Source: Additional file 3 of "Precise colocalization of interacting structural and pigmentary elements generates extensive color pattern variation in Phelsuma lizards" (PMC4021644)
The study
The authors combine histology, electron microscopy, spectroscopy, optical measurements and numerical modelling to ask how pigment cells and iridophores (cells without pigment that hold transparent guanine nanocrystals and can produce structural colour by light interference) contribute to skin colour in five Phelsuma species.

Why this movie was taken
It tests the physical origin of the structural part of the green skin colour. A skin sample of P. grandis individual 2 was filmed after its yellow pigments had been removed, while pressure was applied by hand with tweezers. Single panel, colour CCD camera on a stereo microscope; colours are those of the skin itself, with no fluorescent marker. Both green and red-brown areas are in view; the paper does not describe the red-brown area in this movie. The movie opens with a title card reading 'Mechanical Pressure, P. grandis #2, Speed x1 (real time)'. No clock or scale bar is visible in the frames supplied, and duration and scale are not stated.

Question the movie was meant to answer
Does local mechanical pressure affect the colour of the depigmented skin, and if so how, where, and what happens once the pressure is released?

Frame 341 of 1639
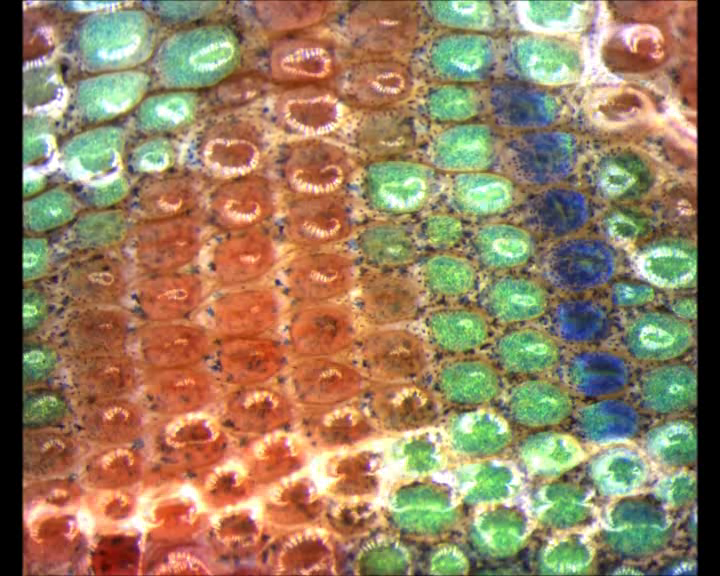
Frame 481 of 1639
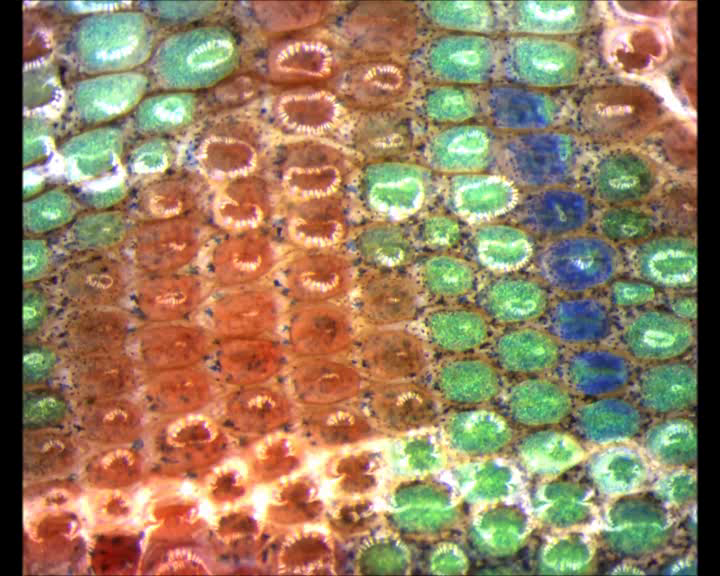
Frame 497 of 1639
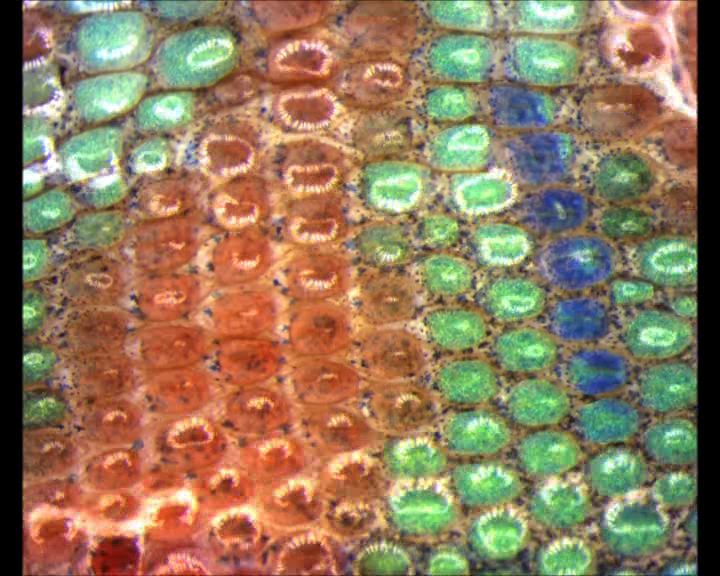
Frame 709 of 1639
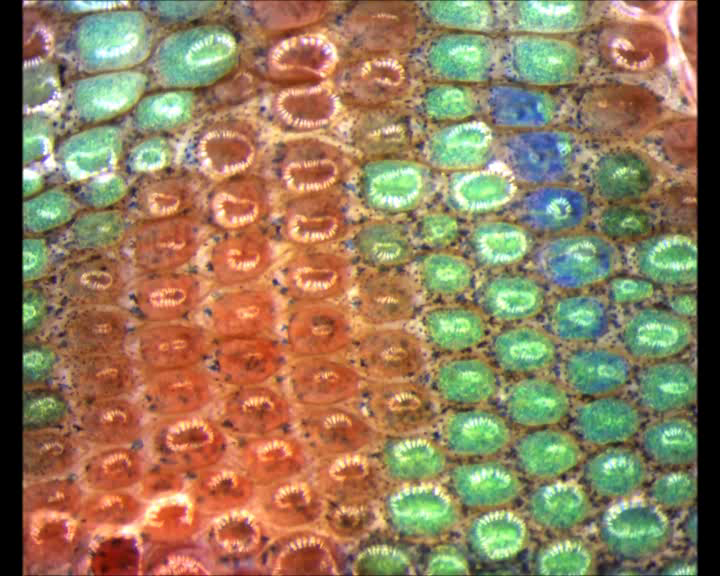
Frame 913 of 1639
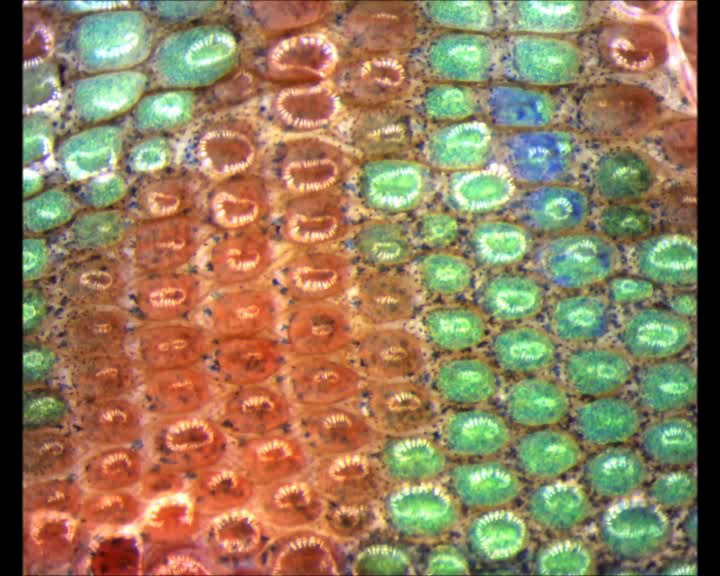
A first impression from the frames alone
Pressed scales recover in sequence, each with its own delay and switch, not in one shared decay. Frames: after release at about 233 the core scales stay deep blue for a long stretch (234 to about 560) with only modest brightening. They then pass from blue to teal or green in successive windows: the two scales below the largest mostly between 607 and 709, the largest mostly by about 793, the third scale around 709-933, and the second from the top after 913. Known: a single linear viscoelastic relaxation with one time constant is fastest immediately after unloading. Inference: the lag and staggered order may reflect different starting compression, a slow process that reaches scales one after another, or a threshold such as crystals held together until they separate. Hue is non-linear: a stack reflecting violet or ultraviolet could re-expand for a long time before looking different, so part of the lag may be only apparent.

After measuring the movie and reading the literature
Pressed gecko scales regain green one after another
After tweezers squeeze a row of seven gecko scales blue, they turn green again gradually and at different times, the two scales nearest the tweezers' tip returning at least about twice as slowly as any other, and no sudden switch is seen.

Two tests this finding most needs cannot be run: the load on each scale was not measured, and no ultraviolet spectra exist. A third came out against the simplest account: one relaxation from release to the end does not fit, even for the four lower scales.

What is seen is this. The tweezers lift at about frame 202, leaving a row of seven deep-blue scales. All seven return towards green, crossing the blue-green midpoint at frames 430, 626, 638, 671, 834, 1568 and 1581, from under the shaft to the tip. Pixel times show that two pairs are ties, so four timing groups are secure. Unpressed scales change little and no colour steps occur at video keyframes. The return is gradual in all five scales whose course is complete, and within pixels. The first reader's 'switch' is therefore not supported.

Do the scales share one curve? From frame 520, with the paper's multilayer parameters, three of seven scales fit one time constant of 108-121 file frames, whichever start frame or region size is used; a fourth agrees but had nearly finished. Against this, individual fits spread up to 1.4-fold, rates at equal colour diverge late in recovery, late pixels are slower in two scales, and the raw green channel prefers a logistic in five of seven. Shared relaxation is adequate, not proved. The two tip scales are slower in every fit (323-873 against 98-203 frames for the rest) and end less green, although green before contact by eye.

The early lag is partly optical, since hue says little when stacks reflect violet or ultraviolet. But four scales start slowly even in converted spacing. A liquid film retreats at frames 493-505 and disturbs untouched scales, so this lag cannot be assigned to the tissue.

The cause is untested. Scales in the drying movie also recolour at different times without pressing, which makes slow water return plausible only.

The paper states that relaxation restores the colour. Figure 2e appears to show these recovery frames reversed (visual match); Figures 3 and 4 and the supplements hold no time course. Slow recovery of squeezed wet tissue is known. What remains is a small detail from one press: scales recover smoothly, out of step, and most slowly near the tip.

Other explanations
1. One universal curve for all seven scales, shifted only by starting compression: fails for A and B in colour and model spacing. Initial relative brightness does not predict order (rho -0.07, n=7), but brightness is a poor gauge when the peak is in the UV. 0.1.
2. Threshold release of stuck crystals: expects abrupt change per pixel or scale; none seen. The slow start in C-F is what it would need, and is not excluded. 0.1.
3. A front (water or film edge) moving from shaft to tip: order follows position, and E speeds up across the 493-505 film event. Against: D, F and G had begun earlier, and E and F cross together by pixels. 0.17.
4. Codec, keyframe, drift or exposure artefact: unpressed scales are stable after 520 and no steps occur at keyframes. 0.03 for the order; the film event may distort the early lag.
5. Tip scales injured or partly dried: A/B/C end at ln(B/G) about 0, 0, -0.18 versus -0.31 to -0.42 in D-G; A and B have not finished. 0.1 as the whole cause of tip slowing; could act together with the best explanation.

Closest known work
Nearest, opened: PMC4021644, the same movie and the same return to original colour. Left as new: the staggered order, the smooth course and the slower tip scales, in one press. PMC4366488 (opened, passages): chameleon iridophore lattice blue-shifted by hypertonic solution with single-cell video; same spacing-to-colour logic, osmotic not mechanical, no recovery from compression in the passages read. PMC11273480 (opened, passages): model of pitting edema where an indentation outlasts the load through fluid flow; same kind of slow recovery, no colour. PMC6958526 and PMC11161791 (abstracts only): poroelastic indentation; zebrafish colour change by crystal tilt. Nine searches (36 are eight of them listed; none other is relied on) returned no scale-by-scale recovery of pressed iridophore skin; open titles and abstracts only.

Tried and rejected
Keyframe steps as cause of apparent switches: rejected. Pure time-scaling from release: worse than time shift for G (0.074 vs 0.025), about equal for C, D and F. One shared relaxation for D-G from the hue peak: poor. Single exponential in raw green channel: poor from 283 except G, and worse than logistic after 510 in A-D and F. Adding C to the shared D-G time constant: worse at 520 (C rms 0.018-0.022), tolerable by 600 (0.009-0.012). Initial darkness as predictor of order: no correlation. Absolute nanometres not used: the camera map was fitted. My earlier wording 'four of seven share one curve' is narrowed to three tested plus one weakly tested; 'five times slower' is withdrawn for a range.

